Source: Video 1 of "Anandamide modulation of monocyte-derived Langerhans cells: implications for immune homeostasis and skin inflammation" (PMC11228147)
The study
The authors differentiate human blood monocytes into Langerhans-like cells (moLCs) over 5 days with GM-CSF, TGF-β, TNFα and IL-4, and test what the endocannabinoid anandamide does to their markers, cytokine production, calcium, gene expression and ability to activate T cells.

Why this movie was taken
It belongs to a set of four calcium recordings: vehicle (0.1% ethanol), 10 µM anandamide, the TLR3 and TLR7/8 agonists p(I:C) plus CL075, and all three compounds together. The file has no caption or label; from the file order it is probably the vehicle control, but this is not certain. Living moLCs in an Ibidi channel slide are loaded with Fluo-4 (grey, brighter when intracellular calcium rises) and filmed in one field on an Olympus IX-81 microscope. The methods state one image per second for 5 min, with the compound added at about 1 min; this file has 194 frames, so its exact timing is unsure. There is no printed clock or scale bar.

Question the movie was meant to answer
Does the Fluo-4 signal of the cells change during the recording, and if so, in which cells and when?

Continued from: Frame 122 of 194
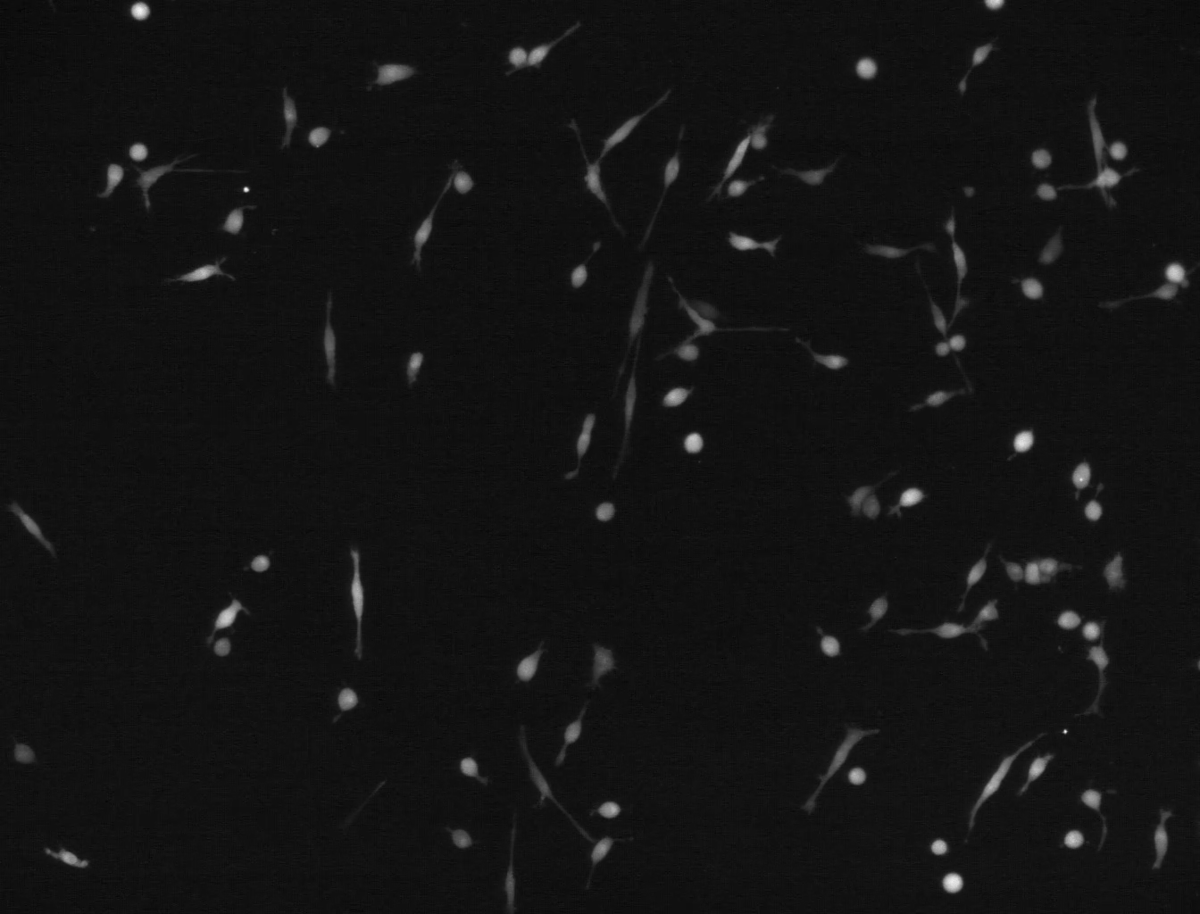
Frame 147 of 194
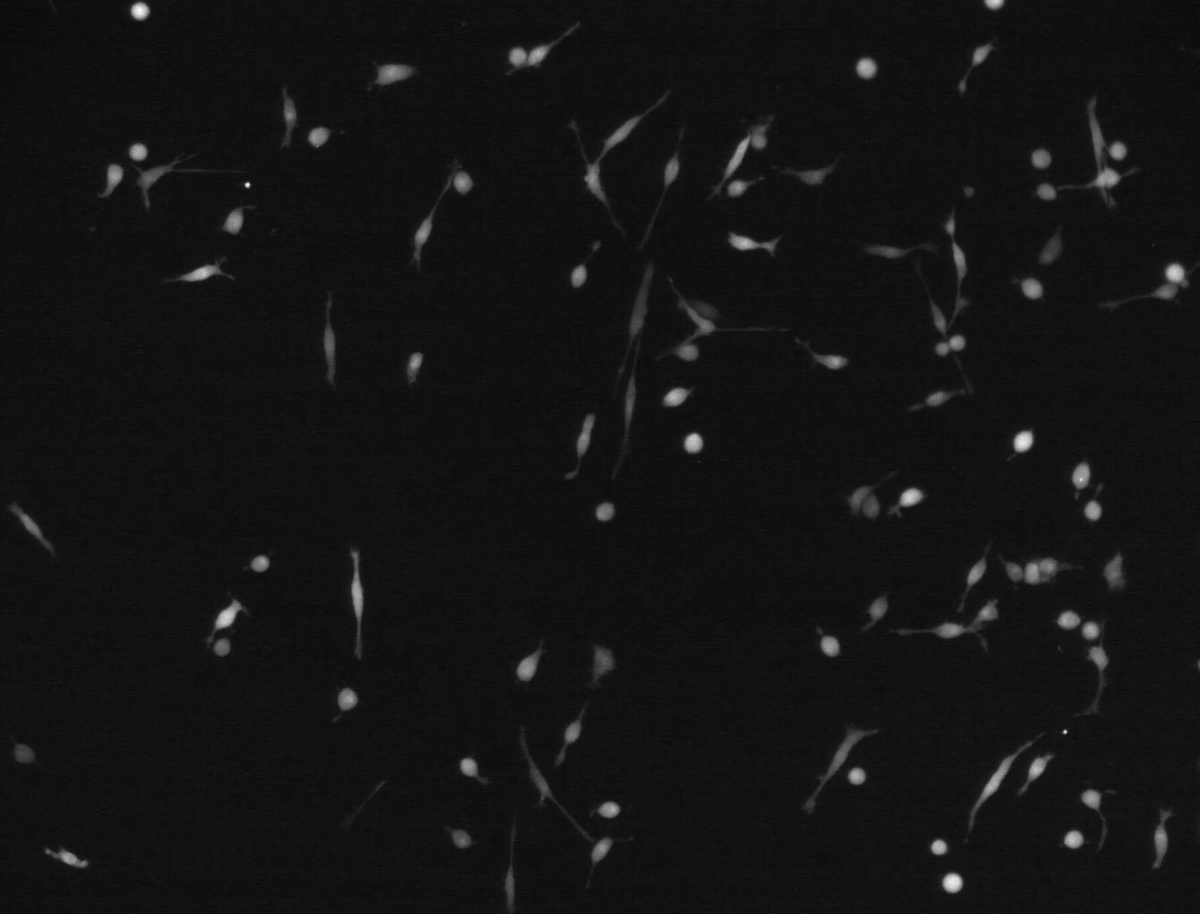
One attached cell now gives a brief calcium-like signal, 112 frames after the flow began. The spindle-shaped cell of the small three-cell cluster, already slowly brightening, gains about 12% over its whole body within one frame (127) and loses much of that gain over the next 10–15. Its round neighbour, which touches it, does not change, nor does any other cell at that moment, so neither illumination nor focus explains the step. Rapid rise and slower recovery are what store release or channel opening followed by pumping would produce, though Fluo-4 alone cannot tell which. It is small, single and far from the addition, so it is probably spontaneous.

The rest of the population keeps creeping upward: the typical cell is about 9% above its start, and about two in five have passed 10%. No other cell flashes in turn, so prominent oscillations are absent. The long processes neither extend nor retract measurably, which is not surprising because remodelling of dendritic-cell processes generally takes minutes.

The landed cell stays beside the bent cell without spreading and dims slightly, perhaps by settling or a small focus change. The free particle creeps about a quarter of a cell width toward the tip of a neighbouring cell's long process, which stays put; faint drift probably carries it.

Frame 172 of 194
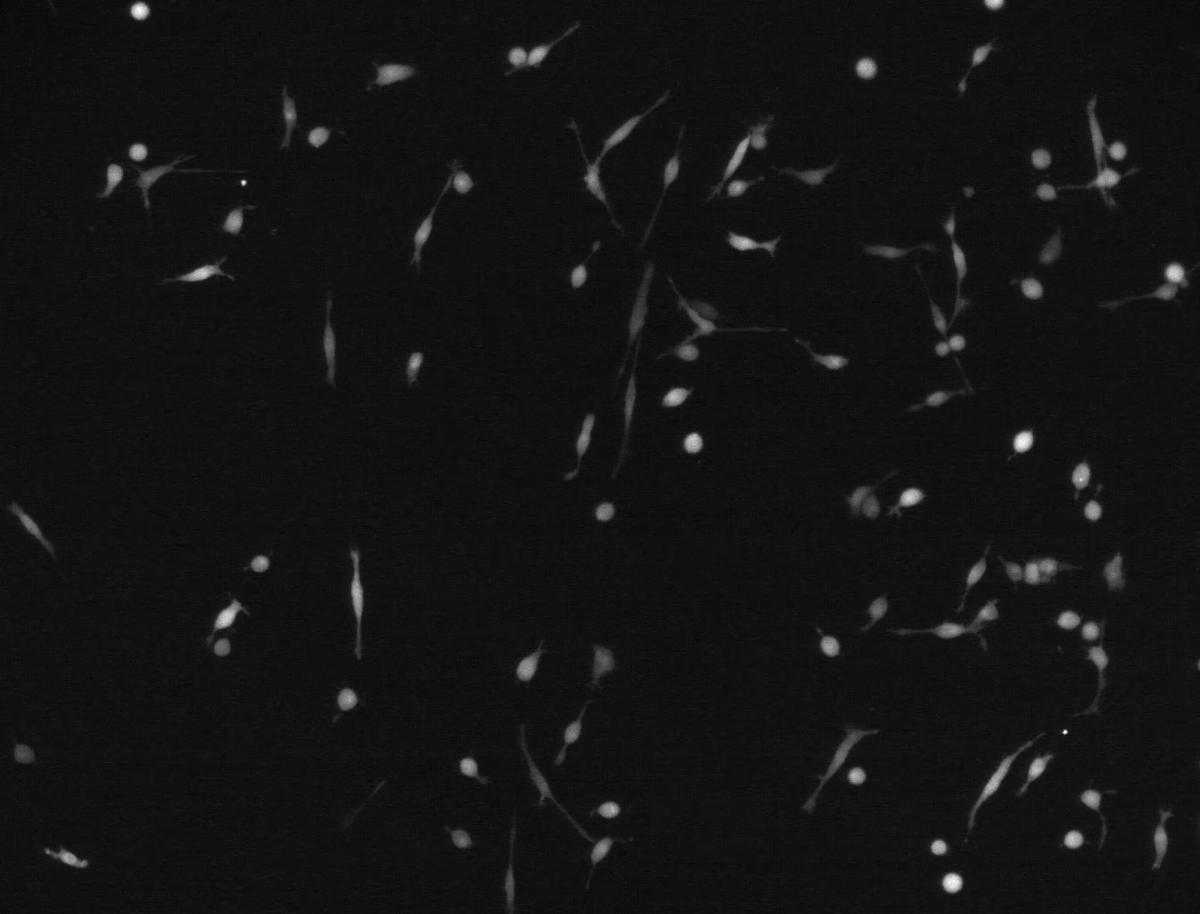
The attached cells continue their slow, uneven rise in Fluo-4, 157 frames after the flow began. The typical cell is about 10% above its starting level and half have passed 10%. The dim stretched cell overlying a bright branched one, which began as one of the weaker cells, has gained about 36%; the forked spindle is up about 32%, and the oval cell and the isolated round cell near 25%. Because both stretched and round cells lead, shape does not decide which cells brighten, although the original brightness ranking is largely preserved and probably reflects thickness and dye load. A few cells have scarcely changed. Slow calcium gain in some cells is a reasonable guess, but continued dye conversion or light-driven stress is not excluded. No further cell shows an abrupt transient.

The free particle creeps a little farther, by a fraction of a cell width, and now lies just beside the outer end of the neighbouring cell's long process. The process neither bends nor brightens, so there is no sign that the cell is capturing it or signalling on contact; faint drift remains the simplest explanation. The landed cell and the point near the spindle-shaped cell's tip keep their places. The gradual pattern fits vehicle without identifying the treatment.

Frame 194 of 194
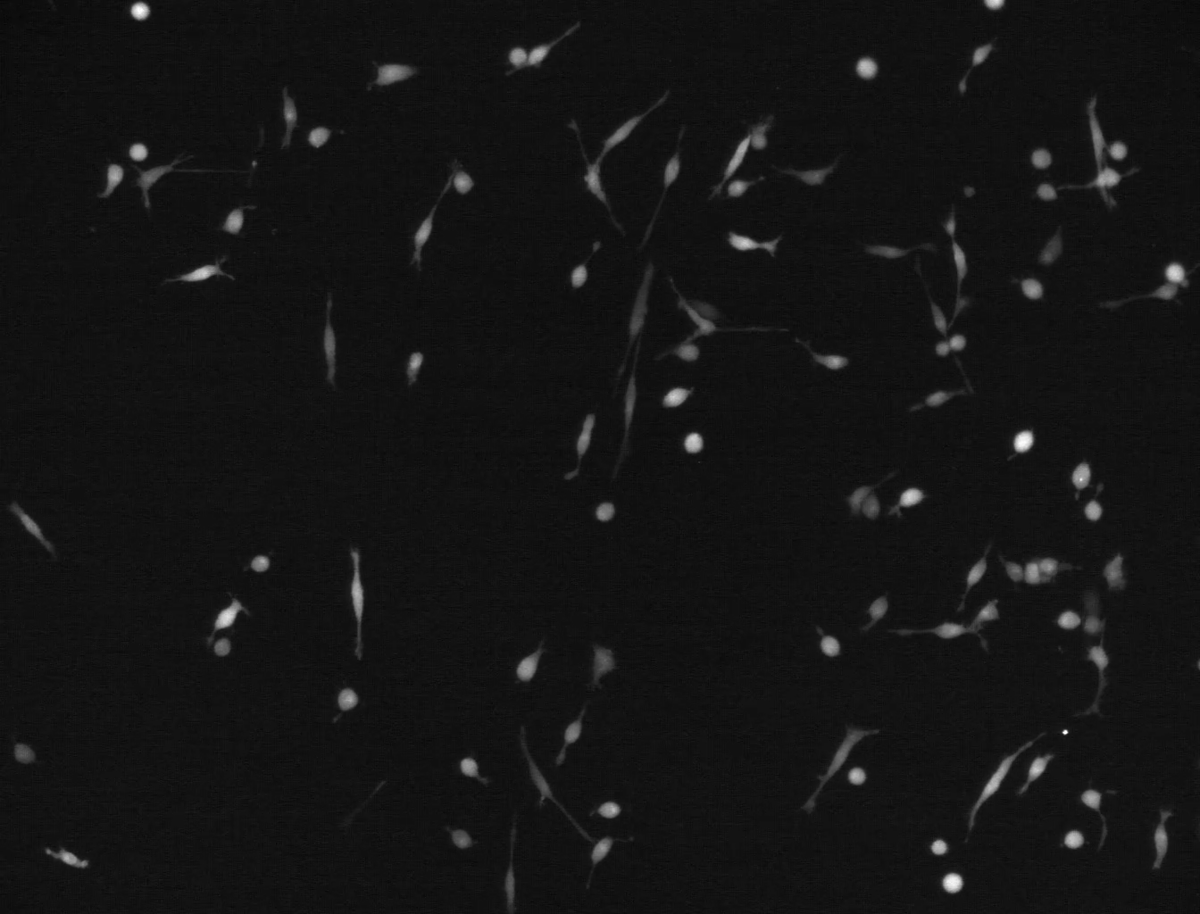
The attached cells end the recording modestly brighter than they began, 179 frames after the flow started, and the medium has probably just begun moving again. The typical cell has gained about 12% and two thirds have passed 10%. The strongest gains, about 30–50%, are in the dim stretched cell, the cluster spindle, the forked spindle, the oval cell and the isolated round cell. No cell reaches 1.6 times its starting signal, and the outline of the isolated round cell scarcely changes, so its rise is not simply rounding. This slow creep has no abrupt start, so it probably reflects gradual calcium gain or continued dye conversion rather than a triggered release.

In the last two frames the medium's light rises slightly, as it did just before the first flow. In the last frame the landed cell beside the bent cell is dimmer and drawn out away from it, and the free particle beside the neighbouring cell's long process has left its place as a faint streak in a similar direction. Two loose objects moving together suggest renewed flow, perhaps another addition or handling of the slide.

The landed cell's light is smeared by movement during the exposure, so its dimming is not falling calcium; it had not adhered firmly. The point near the spindle-shaped cell's tip stays in place and bright, so it is attached to something. Anchored cells keep their processes, and the file ends too soon to judge any response to this second disturbance.

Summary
These Langerhans-like cells show no large or shared calcium response, but their Fluo-4 is not flat. Through frame 14 it was steady, giving a baseline. At frames 15–17 fluid swept weakly held cells away and the medium's faint light fell by about a tenth, so fresh solution probably reached the field, most likely with the compound. Spindle-shaped and many round cells stayed anchored. The flow then eased: a drifting glow slowed (frames 19–25), a particle rolled off its cell (frames 19–26), and a suspended cell settled (frames 32–59).

From then on the attached cells brightened slowly and unevenly. The typical cell gained about 3% by frame 47, 7% by frame 122 and 12% by the end; the strongest gained 30–50% and a few almost nothing. One spindle-shaped cell in a small cluster added a brief step of about 12% at frame 127, then partly recovered. In frame 194 the landed cell and the free particle were displaced together, consistent with renewed flow. Frame spacing is unconfirmed, so times are given in frames.

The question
Yes, modestly. Of 91 attached cells measured against local background, none was more than 10% above its start at frame 14, 18 were by frame 97, and 60 by the end; none reached 1.6 times. The rise is gradual, without an abrupt onset at the flow; a 2% gain just after it may partly reflect the darker medium. The sudden light changes come mostly from drifting, settling or departing material, with the frame-127 step as the clear exception in a cell body. Two other files of the set (Videos 2 and 4) contain single cells that rise two- to four-fold, with the same kind of measurement, while Video 3 stays quiet. All four files show a slow upward drift in the typical cell, so the drift itself is probably not specific to one treatment. Strong responders in Videos 2 and 4 would fit anandamide being in those two, as the file order suggests, and this movie being vehicle. But the quiet Video 3 shows that a lack of strong responders cannot separate vehicle from the TLR ligands alone. The last disturbance comes too late to judge.

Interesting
1. Neighbouring cells creep upward by very different amounts, from almost nothing to about half. Some may be slowly losing the balance between leak and pumps, or converting leftover dye. Confidence is high for the uneven rise and low for its cause. Repeat with a ratiometric dye, extracellular calcium removal, reduced illumination and a viability dye.

2. One cluster spindle gains about 12% throughout its body within one frame, then decays over 10–15 frames, while the round cell touching it does not change. This is probably a small spontaneous calcium transient, not passed to its neighbour. Confidence is moderate. Longer recordings without any addition would give the spontaneous rate; store depletion with thapsigargin would test its source.

3. A tiny point just off a process tip brightens several-fold within two or three frames, around frames 41–43 and 91–92, fades more slowly after the first, later dips and recovers, and holds its place through both flows. It could be a membrane fragment or a thin process end with its own calcium transients, or stuck debris turning in place. Confidence is low. A membrane label, a calcium-insensitive dye and z-stacks would separate these.

4. Flow removes some round cells, but others stay, one leaning and springing back, and anchored cells show no prompt calcium rise. Adhesion may vary with maturation, and this shear may be too weak to open mechanosensitive channels such as Piezo1. Confidence is high for the unequal adhesion and low for its cause. Apply calibrated shear, use the Piezo1 agonist Yoda1 as a positive control, and stain for integrins, langerin and CD83.

